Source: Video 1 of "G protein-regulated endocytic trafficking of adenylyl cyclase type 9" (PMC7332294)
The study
The authors ask where adenylyl cyclases, the membrane enzymes that make cAMP when stimulated by the G protein Gs, are located in human cells, and whether activating Gs-coupled receptors affects this. They compare two isoforms, AC1 and AC9, mostly in HEK293 cells, using tagged proteins.

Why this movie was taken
It is the live-cell companion to fixed-cell images of tagged AC9 with and without agonist. HEK293 cells overexpress AC9 tagged with EGFP on its C-terminal cytoplasmic domain; the single greyscale channel shows AC9-EGFP (brighter means more tagged protein). HEK293 cells naturally express the beta-2 adrenergic receptor; the caption does not mention added receptor. The agonist isoproterenol (10 µM) is added at t = 0 on the printed clock. Confocal series, one panel, 300 frames; the clock runs from -30 s to 1465 s, so about 5 s per frame (worked out from the clock). The caption says 30 min. No scale bar is given.

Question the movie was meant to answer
Where is AC9-EGFP in living cells before and after isoproterenol, and does its distribution change over time?

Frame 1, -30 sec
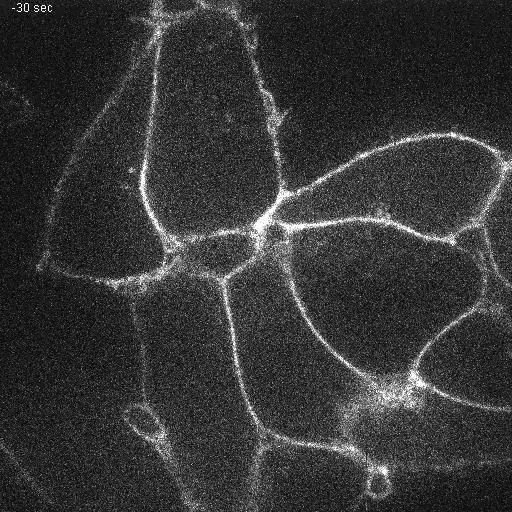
AC9 is a twelve-span membrane enzyme whose two cytoplasmic catalytic domains together convert ATP to cAMP. Normally, an agonist-bound beta-2 adrenergic receptor loads Gs with GTP, and Gαs then binds and stimulates the cyclase. The receptor is known from other work to be phosphorylated, bound by arrestin and internalized within minutes of activation, and it can signal again from endosomes. Isoproterenol will therefore test whether the cyclase stays at the surface while its receptor is activated, or also moves into the cell.

Before agonist, these HEK293 cells hold nearly all their visible AC9-EGFP in the plasma membrane, which draws a continuous thin outline around each cell. Borders between neighbours are often brighter than free edges, probably because two AC9-bearing membranes lie too close together to resolve. The hazy patch where several cells meet is probably membrane lying oblique to the optical section rather than an internal pool. Cell interiors are close to background, with only a few faint spots near the membrane in some cells, so any resting endosomal or biosynthetic pool is small or too dim to detect in this plane. The tag reports where AC9 is, not its activity, so cAMP production cannot be read here.

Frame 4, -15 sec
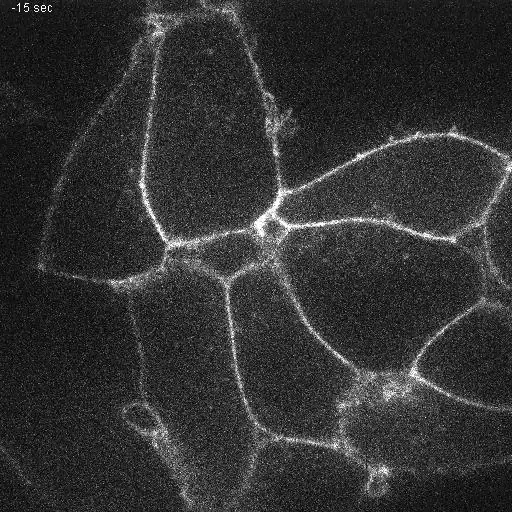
AC9 remains at the plasma membrane in these unstimulated cells, as expected with no agonist yet to load Gs. Every cell keeps its continuous AC9-EGFP outline. The few faint interior spots come and go between frames without building up, so the movie shows no resting flow of AC9 into the cells that is large enough to detect.

The cell borders shift together by small amounts, and the hazy patch where several cells meet gains a sharper edge. Both changes probably come from a slight change of focal plane, and they support reading that patch as sloping membrane rather than an internal pool. Tiny AC9-bearing projections become clearer along one cell's free edge, and the frilly membrane on the tall neighbouring cell changes shape. These may be actin-driven microvilli or ruffles moving at rest, or simply structures entering the section. Similar small shifts after isoproterenol should therefore not be credited to the receptor.

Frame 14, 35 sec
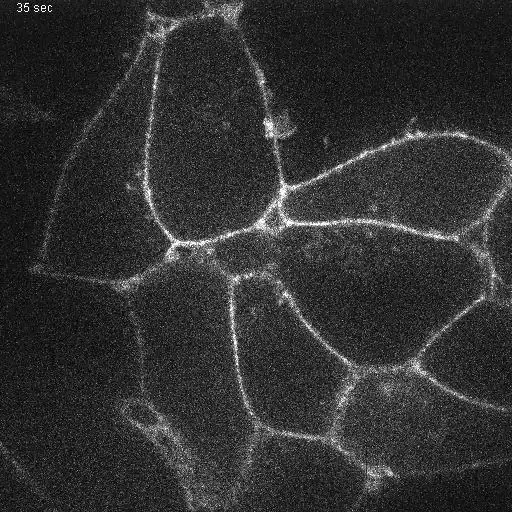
Isoproterenol has been present for 35 seconds, and AC9 is still overwhelmingly in the plasma membrane, with an AC9-EGFP outline around every cell. In other cells, beta-2 receptors activate Gs and raise cAMP within seconds to tens of seconds, while clathrin-mediated uptake of the receptor takes minutes. AC9 is therefore probably already being stimulated at the surface, though the tag cannot show this.

Faint AC9 spots are somewhat easier to see beneath the membrane of several cells, including the large central one. Some were present just before agonist, so they are not yet evidence of induced endocytosis.

The hazy patch where several cells meet fades after agonist and resolves into a clean border, supporting its reading as sloping membrane. The small ring-shaped protrusion below it also collapses or leaves the section. A focal shift on adding drug could explain both, although an early change in cell shape cannot be excluded.

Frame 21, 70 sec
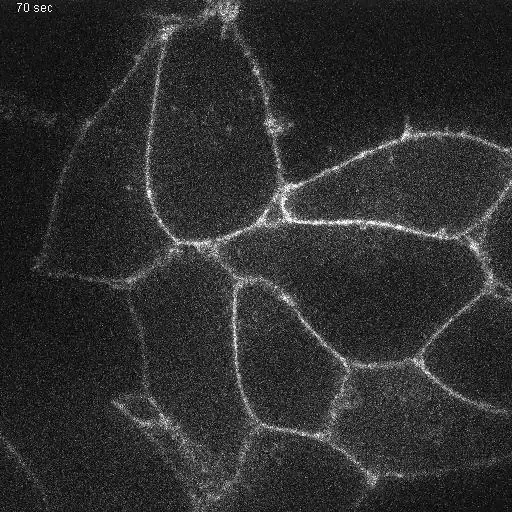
AC9 is still held at the plasma membrane 70 seconds into isoproterenol, with a continuous AC9-EGFP outline around every cell and no build-up inside. The faint spots beneath the membrane of the large central cell, which looked more obvious at 35 seconds, fade rather than accumulate, weakening any reading of them as early induced uptake. A few dim spots remain or appear in the tall cell and its neighbour, but they are no more than the resting background.

The smaller central cell's ragged upper border gradually becomes a smooth, continuous line, and several blurred contacts narrow. The section probably drifted to where these membranes stand more upright, which would also remove spots from view, so their loss does not prove that AC9 returned to the surface.

The tall cell's frill shrinks, and a fine AC9-bearing spike stands out on a neighbour's free edge. This is probably ordinary actin-driven surface remodelling, as before agonist.

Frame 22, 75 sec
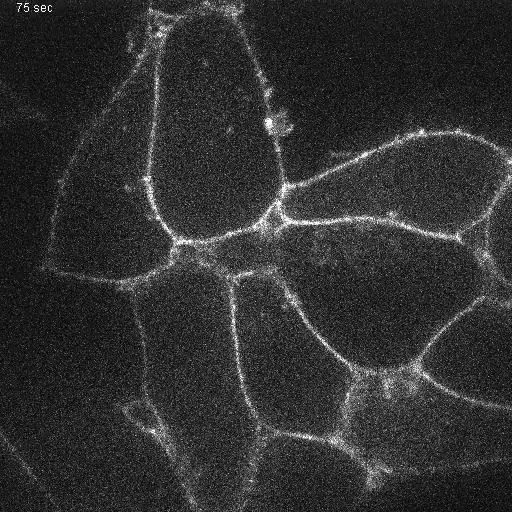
AC9 stays in the plasma membrane across this 5-second step, and nothing suggests a burst of internalization. Contacts throughout the group change at once: the smaller central cell's upper border blurs again, the junctions around it broaden, and a mottled, finger-like patch of AC9-bearing membrane returns just below the large central cell's lower border. So many cells remodelling together within 5 seconds is unlikely. The whole group instead looks most like it did at about 15 to 30 seconds, when the same patch was present, so the focus has probably jumped back toward that depth.

The mottled AC9 haze that reappears beneath the large central cell's upper border is therefore probably its upper or lower surface grazing the section, since endosomes would be expected to build up more gradually. The return also allows a fairer comparison than with 70 seconds: at similar depth, the cells show about as few internal AC9 spots now as they did at 15 to 30 seconds. A few dim spots in the tall cell and its left neighbour stay in nearly the same places, so they may be real vesicles, but they do not multiply.

The tall cell's frill looks larger and a spike on the neighbour's free edge disappears, but refocusing could explain both.

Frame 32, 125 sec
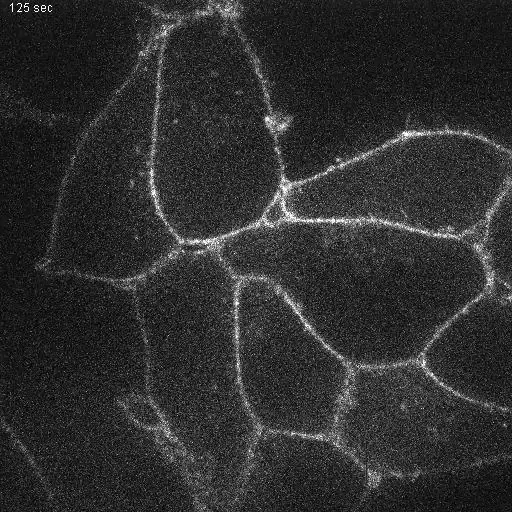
AC9 still sits overwhelmingly in the plasma membrane two minutes into isoproterenol. In other work beta-2 receptors are beginning to enter clathrin-coated pits at about this time, so AC9 is not visibly leaving the surface in bulk with its receptor, although the receptor itself is unseen here.

A few dim AC9 spots lie inside the tall cell, its left neighbour and the cell below the large central cell. They shift or change between frames, as small vesicles would, and the last cell's become somewhat clearer late in the interval. This could be the start of uptake, but spots are too few and faint to separate from resting background or a changing section.

The finger-like folds below the large central cell fade over roughly 25 seconds, and its haze thins without resolving into lasting puncta, supporting sloping surface membrane over endosomes. The smaller cell's upper border sharpens again, and paired membranes now frame small gaps where cells meet. Slow focal drift probably explains much of this, though fold retraction could contribute.

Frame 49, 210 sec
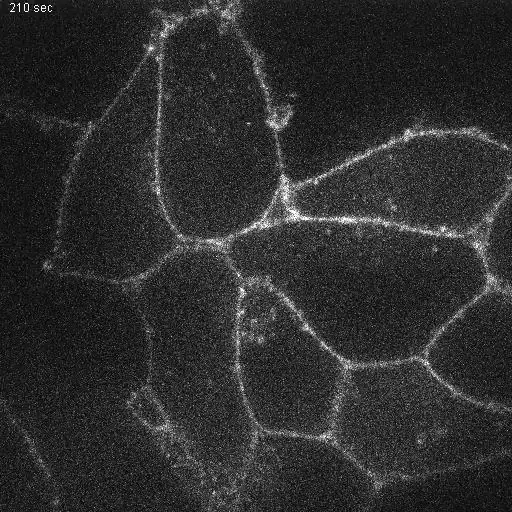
AC9 now appears to be entering the cells: the first convincing internal pool is seen about three minutes into isoproterenol. In the upper part of the smaller central cell, faint mottling gives way to one distinct AC9 spot by 155 seconds, several by 180, and a cluster of spots and possible small rings at 210. The vesicles rearrange between frames, as mobile endosomes would. Fewer spots appear beneath the large central cell's upper border, in its right-hand upper neighbour and in the cell below it, so uptake is probably under way at different rates in different cells.

This timing fits beta-2 receptor endocytosis in other work, but the receptor and endosome markers are unseen here, so shared vesicles are a guess. Gαs also redistributes from the plasma membrane within minutes of isoproterenol in HEK293 cells, even when receptor uptake is blocked (PMC13031922), so AC9 could respond to activated G protein without travelling with the receptor.

The plasma membrane still holds most AC9. Most contacts lose about 5 to 10% of their brightness over this interval, but that slow fade began before the vesicles appeared, so it is probably mostly bleaching or drift. The smaller cell's upper border blurs again, so focal drift may also bring some vesicles into view. Because discrete spots now form beneath the large cell's border, the earlier haze there may have included vesicles as well as sloping membrane.

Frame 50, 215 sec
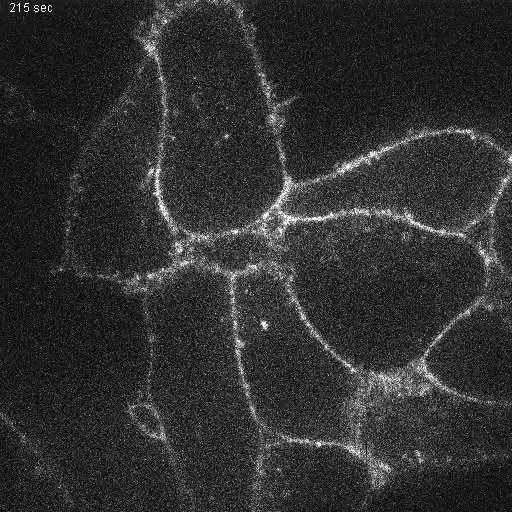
AC9 is still in both places, mostly the plasma membrane with a small internal pool, but the section now cuts the cells at a different depth. Within 5 seconds, borders across the group change shape together. The large central cell's lower contact spreads into a broad AC9 haze, and the pocket between the tall cell and the cells below it, seen before agonist and then lost as the section drifted, comes back. Such wholesale remodelling is implausible this fast. The focus has probably jumped back near the pre-agonist depth, with sloping contact membrane making the haze.

The smaller central cell's cluster of spots is replaced by one compact, much brighter AC9 structure. It could be a larger endosome or several clumped vesicles at this depth; fusion of the earlier spots is possible but cannot be inferred across the jump. The tall cell also shows a few distinct spots, and faint spots, one possibly ring-shaped, persist beneath the large cell's upper border.

The return of the old landmarks makes this more than a second look at the vesicles. Before agonist, a similar section held no such bright structure in the smaller central cell, and outlines that were smooth then now carry small AC9 puncta. This supports a real change in where AC9 is since isoproterenol, although it does not show a sudden rise in uptake at this step, and the two depths are not identical.

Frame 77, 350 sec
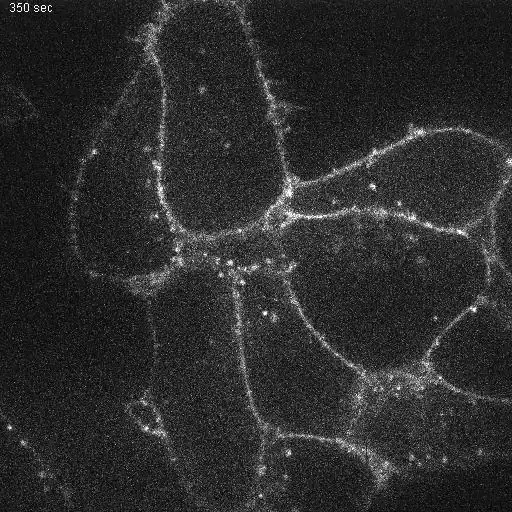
AC9 internalization is now spreading through the group. The left cell already shows several AC9 spots near its border with the tall cell by 235 seconds, and from about 280 seconds discrete spots become more common and brighter there, in the large central cell's upper neighbour, and along lower contacts. The number of detectable vesicles across the cells more than doubles within this interval. A gradual rise across cells is harder to blame on one focal jump than the earlier changes, though drift still affects individual counts.

The smaller central cell's upper border changes from a fairly continuous line to a row of bright AC9 puncta by 350 seconds. These could be endosomes just under the membrane or AC9 clustered in it before uptake; this resolution cannot separate them. Deeper in that cell, the bright structure dims and gives way to faint, paired spots by 235 to 240 seconds. A new bright spot appears by 275 and then creeps only slowly, staying trackable to 350, while dimmer neighbours come and go around it. Some endosomes thus already seem held in place for over a minute while others move or leave the section.

Most AC9 remains at the plasma membrane. Outlines continue to dim slowly, but bleaching or focus could explain that as well as internalization. The spread is consistent with agonist-driven endocytosis, although no untreated control is shown.

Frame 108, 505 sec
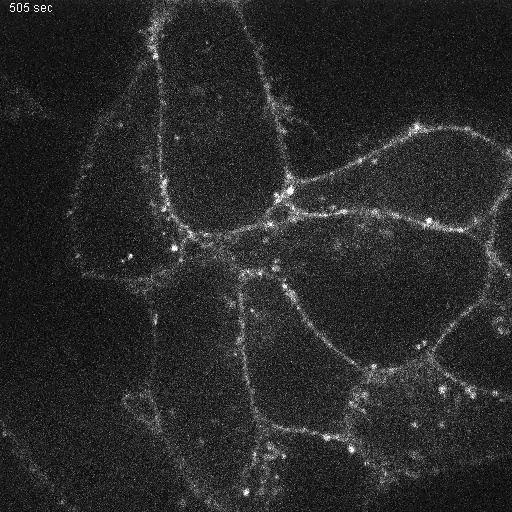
AC9 keeps entering the cells, and its internal pool now consists of brighter, rounder vesicles, some lying well away from the membrane. The clearest rise is in the cell below the large central cell: spots first crowd its left contact around 400 seconds, and by 430 to 480 several bright ones are scattered through its interior. The left cell gains spots along its border with the tall cell, and a few appear inside the tall cell. Larger carriers set deeper in the cell suggest that endocytic vesicles are feeding AC9 into early endosomes, perhaps by fusion, though no fusion is resolved.

In the smaller central cell, one spot persists nearly in place from about 360 to 435 seconds before it is lost, so at least some AC9 vesicles last well over a minute with little movement. Its row of border puncta thins out.

Between 495 and 505 seconds the broad lower contact narrows to a thin line, probably a focal shift, so the fewer spots there need not mean recycling. Possible ring-shaped vesicles appear in a right-hand cell. The plasma membrane still carries much of the AC9.

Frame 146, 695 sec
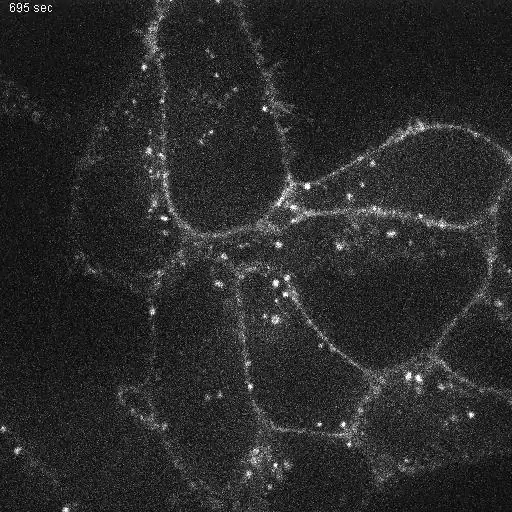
AC9 now sits in distinct vesicles in nearly every cell, over 11 minutes into isoproterenol. The smaller central cell shows the build-up best: one bright spot near its upper end at 570 and 600 seconds becomes several by 630, and a cluster reaches deeper by 695. Spots return to the tall cell from about 525 seconds and reach five or six by 570, and they line the left cell's border with it by 665 to 695. The cell left of the smaller central cell, almost empty until late, now holds a few scattered spots from about 500 to 615 seconds, while the right-hand upper neighbour keeps the small population it already had. Contacts keep broadly similar shapes, so a focal jump explains this rise less well than before.

The vesicles avoid large dark areas, probably nuclei, and gather in the remaining cytoplasm. Beneath the large central cell's upper border, mottling gives way to fewer, brighter spots, while bright vesicles move and pair up in the cell below. This fits early endosomes collecting AC9 by fusion, though no fusion is resolved.

Plasma membrane AC9 remains substantial, with several measured outlines still at roughly half to two-thirds of their starting brightness. The loss could reflect internalization, bleaching or focus.

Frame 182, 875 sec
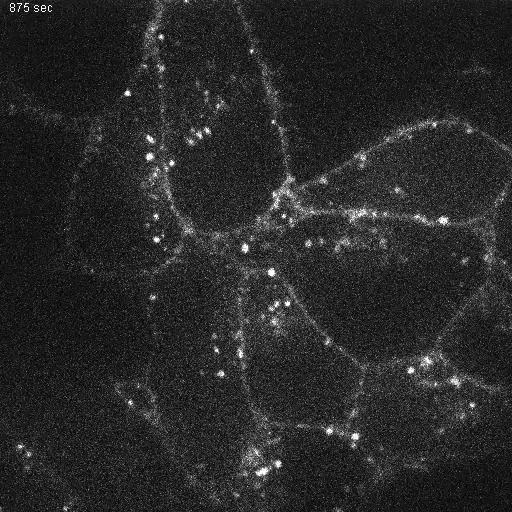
AC9 continues to redistribute within the vesicle pool, which changes unevenly while the total number of visible vesicles holds roughly level, as near a plateau. The left cell gains most: its row beside the tall cell brightens until its vesicles hold, by about 770 to 825 seconds, around twice the AC9 signal they had at 620 to 695. The tall cell first loses about half its visible spots and then recovers, with brighter ones from about 765 seconds; by 875 several line up at the edge of its dark, probably nuclear area. The cell left of the smaller central cell regains a few spots late. Beneath the large central cell's upper border, and in the smaller central cell's upper cytoplasm, vesicles keep rearranging with little net increase. Uptake may be nearly balanced by recycling or degradation, neither of which is seen directly, or vesicles may simply move in and out of the section. Return to the same region beside the nucleus suggests a favoured endosome site, probably organized by microtubules.

Several plasma membrane outlines fade while many vesicles stay bright. Bleaching alone should dim both, so this favours redistribution, although focus and membrane tilt still matter. Substantial AC9 remains along contacts, where bright puncta move or are replaced between frames; some could be endosomes beside the membrane rather than surface clusters.

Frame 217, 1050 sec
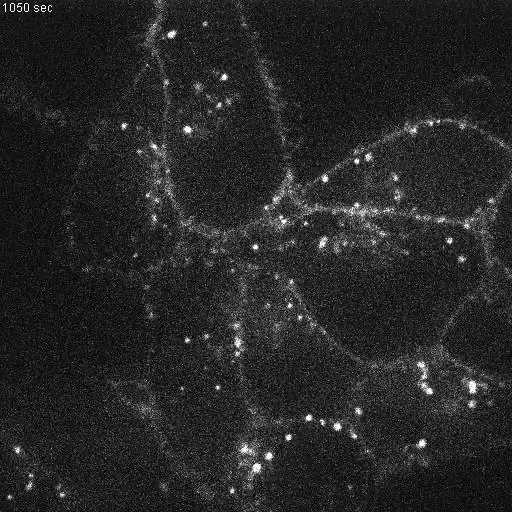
AC9's vesicle pool grows once more and then levels off. Across the cells, visible vesicles rise by roughly a third just after 875 seconds and then hold nearly constant from about 900 to 1050. The large central cell's upper cytoplasm and the cell below it contribute most, each approaching twice its earlier number. In the cell below, scattered vesicles draw together into a hazy central territory and line up as two short chains at its sides by about 1005 to 1050, as endosomes clustering would.

Elsewhere the pool mostly reorganizes. In the smaller central cell, vesicles remain distinct through 1020 seconds and then dim by 1050, and the left cell's row beside the tall cell also weakens. Recycling or degradation could contribute, but vesicles may simply leave the section. In the tall cell, the row beside the probable nucleus repeatedly changes number and ends as one bright spot; clustering or fusion fits, though no merger can be followed.

Along the lowest contact, several bright AC9 puncta keep nearly the same spacing from 960 to 1050 seconds. In other cells, ordinary clathrin-coated pits last about 62 seconds, whereas flat clathrin plaques on the adherent surface last several minutes (PMC2731173). These puncta are therefore probably endosomes held beside the membrane or stable surface clusters.

Several contacts fade further while vesicles elsewhere stay bright, which again suggests redistribution, with focus and membrane tilt as alternatives.

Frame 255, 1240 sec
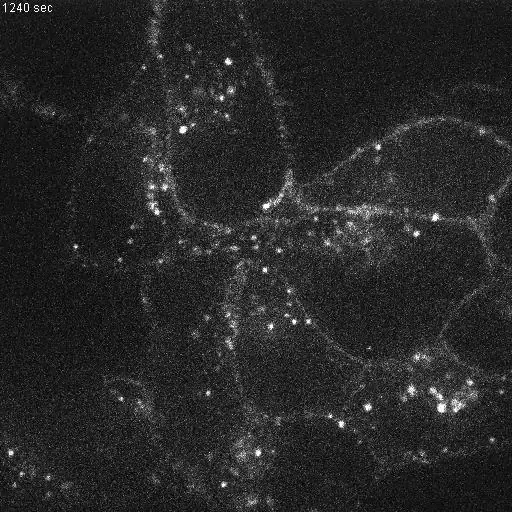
AC9 is now close to a surface-vesicle steady state, with a nearly constant number of visible vesicles, but the vesicles are still very mobile. In the cell below the large central cell, the left-hand chain comes apart by 1115 to 1145 seconds, and its vesicles spread into an arc before a tight cluster forms deeper in the cytoplasm by 1210. That chain was therefore probably endosomes meeting temporarily rather than fusing. The new cluster suggests movement toward a favoured endosome site, probably along microtubules, though no fusion is resolved.

Under the large central cell's contact with its upper neighbour, a diffuse, mottled AC9 patch has become plain. It is about one and a half times as bright, relative to the cell's dark nuclear area, as it was in the first eight minutes, although most outlines have dimmed. It could be crowded small vesicles or tubules below the resolution limit, or sloping membrane brought in by slow drift.

The left cell's row beside the tall cell is strong again, so its earlier weakening was more likely vesicles leaving the section than lasting loss. The tall cell gains small, dim AC9 spots by 1210, while one bright vesicle stays beside its probable nucleus throughout, as a longer-lived endosome might.

Along the lowest contact, most puncta disappear by about 1145, but one bright spot remains, so not all were stably held.

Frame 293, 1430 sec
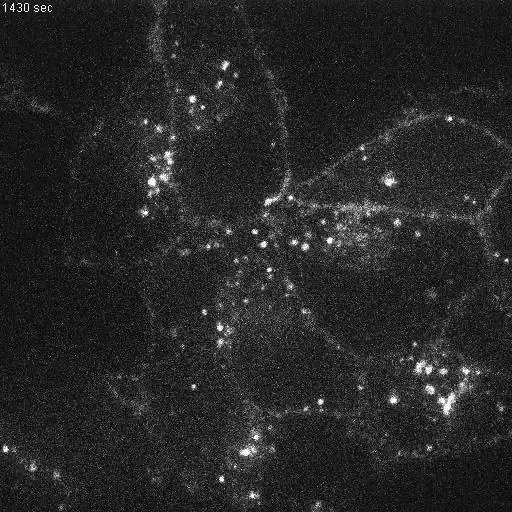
AC9's vesicle pool grows again late in the response, and its vesicles become larger and brighter in several cells. The cell below the large central cell gains most clearly: its deep cluster goes from about seven to eleven visible vesicles by 1375 to 1430 seconds, opening into separate bright spots with one very bright body at its deep end. It stays in the same territory, which supports a favoured endosome site. The cell left of the smaller central cell, sparse until now, gains a bright vesicle near their shared border from about 1250 seconds and several spots in all. In the left cell, the row beside the tall cell swells into a dense cluster, and several bright vesicles persist in the large central cell's upper left cytoplasm from about 1305.

In the large central cell's upper neighbour, two spots come together between 1335 and 1400 seconds and appear as one bright body with a halo by 1430. This suggests endosome clustering or fusion, but separate membranes below the resolution limit cannot be excluded. The tall cell's bright vesicle beside the probable nucleus is lost by about 1260 seconds, so it moved away, broke up or left the section.

The smaller central cell's borders fade and become spotty, while other contacts keep AC9. Internalization remains partial; bleaching and focus may add to the fading, but bleaching cannot explain brighter vesicles.

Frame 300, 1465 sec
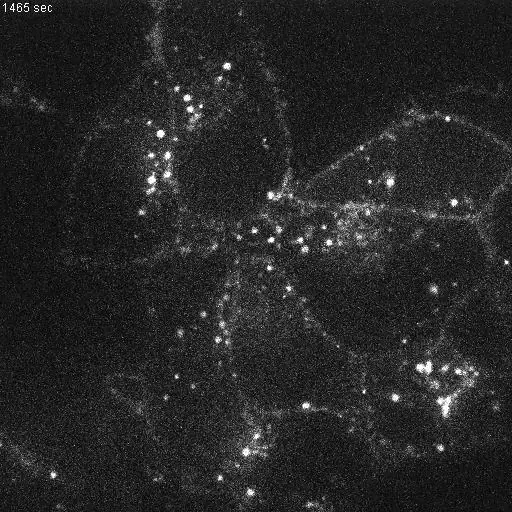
AC9 ends the movie split between a weakened plasma membrane pool and many mobile vesicles, with slightly more vesicles visible than at 1430 seconds. The large central cell adds several, including a bright one far from its main group that sharpens within about 10 seconds; arrival in the section explains that better than new uptake. The left cell's dense cluster loosens into separate bright spots, so its swelling at 1430 was at least partly vesicles crowding together rather than fusing. In the large central cell's upper left cytoplasm, several vesicles barely move, while the deep cluster in the cell below rearranges within the same territory. Some endosomes therefore seem held locally, perhaps tethered to cytoskeleton.

AC9 outlines persist, several at a quarter to a half of their starting brightness, so internalization is still partial after 24 minutes, and some of the missing signal must be bleached or out of the section. The whole sequence, from surface outlines to a vesicle pool emerging around three minutes and later brightening, supports isoproterenol-driven endocytosis of AC9. Without an untreated movie or endosome marker, cause and compartment remain inferred, and continued cAMP production inside is unknown.

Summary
In HEK293 cells, agonist-bound beta-2 receptors normally activate Gs, which stimulates AC9 to make cAMP; the receptors then enter endosomes within minutes. This movie shows that the enzyme relocates too. From -30 to about 125 seconds, AC9-EGFP lies almost entirely in the plasma membrane, with only a few faint interior spots. The first convincing vesicle pool appears at 180 to 210 seconds. Puncta spread through the cells from about 235 to 350 seconds, and brighter vesicles lie deeper in the cytoplasm by 430 to 480. Nearly every cell has them by 695. Visible vesicles then increase in steps: level from about 620 to 875 seconds, about a third more by 900, level again to 1240, and higher still to the end. By 1465 seconds surface outlines are dim but still present. Clathrin-coated vesicles feeding early endosomes could produce this sequence, but neither the route nor the compartment is labelled. The tag does not report cAMP production.

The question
The movie answers where AC9-EGFP is, and that its distribution changes, clearly; it answers why only partly. Before isoproterenol (-30 seconds) AC9 outlines the cells, and it remains there at 75 seconds. At 215 seconds the focus jumps back near the pre-agonist depth and AC9 puncta are present where there were none. By 350 seconds puncta lie at and beneath the membrane, and at 875 and 1465 bright vesicles occupy the cytoplasm. Measured outlines lose about half to three-quarters of their brightness, but the total signal in the section also falls by nearly half and some fading precedes the vesicles, so bleaching and focus contribute and the internalized fraction cannot be read from the outlines. Neither would readily produce brighter vesicles across many cells over 20 minutes. Without an untreated movie, dependence on isoproterenol is inferred here. Other work reports that AC9 needs beta-2 receptor activation to reach endosomes in HEK293 cells, but reaches them without receptor activation in striatal neurons (PMC11436756). The movie ends before 30 minutes.

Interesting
First, AC9 vesicles repeatedly occupy local territories, such as the left cell's border with the tall cell and the dense cluster below the large central cell at 1465 seconds. Single vesicles can also stay nearly still for over a minute, as in the smaller central cell from 275 to 435 seconds. Microtubules may hold endosomes there. I am fairly confident of the clustering, not its cause; nocodazole and a tubulin label would test it.

Second, a mottled AC9 patch beneath the large central cell's upper border brightens gradually from about 500 seconds, to roughly 1.7 times its early level over the nuclear area, while most outlines dim. A second compartment, such as recycling tubules or crowded small vesicles, is possible, but slow drift onto sloping membrane could make it. Confidence is low; fast volumetric imaging with Rab5, Rab11 and Golgi markers would help.

Third, AC9 is lost unevenly from the surface. The large central cell's contact with its upper neighbour and several free edges lose about half to three-fifths of their brightness, whereas its contacts with the smaller central cell and its right-hand neighbour lose nearly three-quarters. Contacts as a class therefore do not protect AC9 from loss. Real differences in uptake or changing membrane tilt could explain this. Confidence is low; a membrane dye for normalization would separate them.

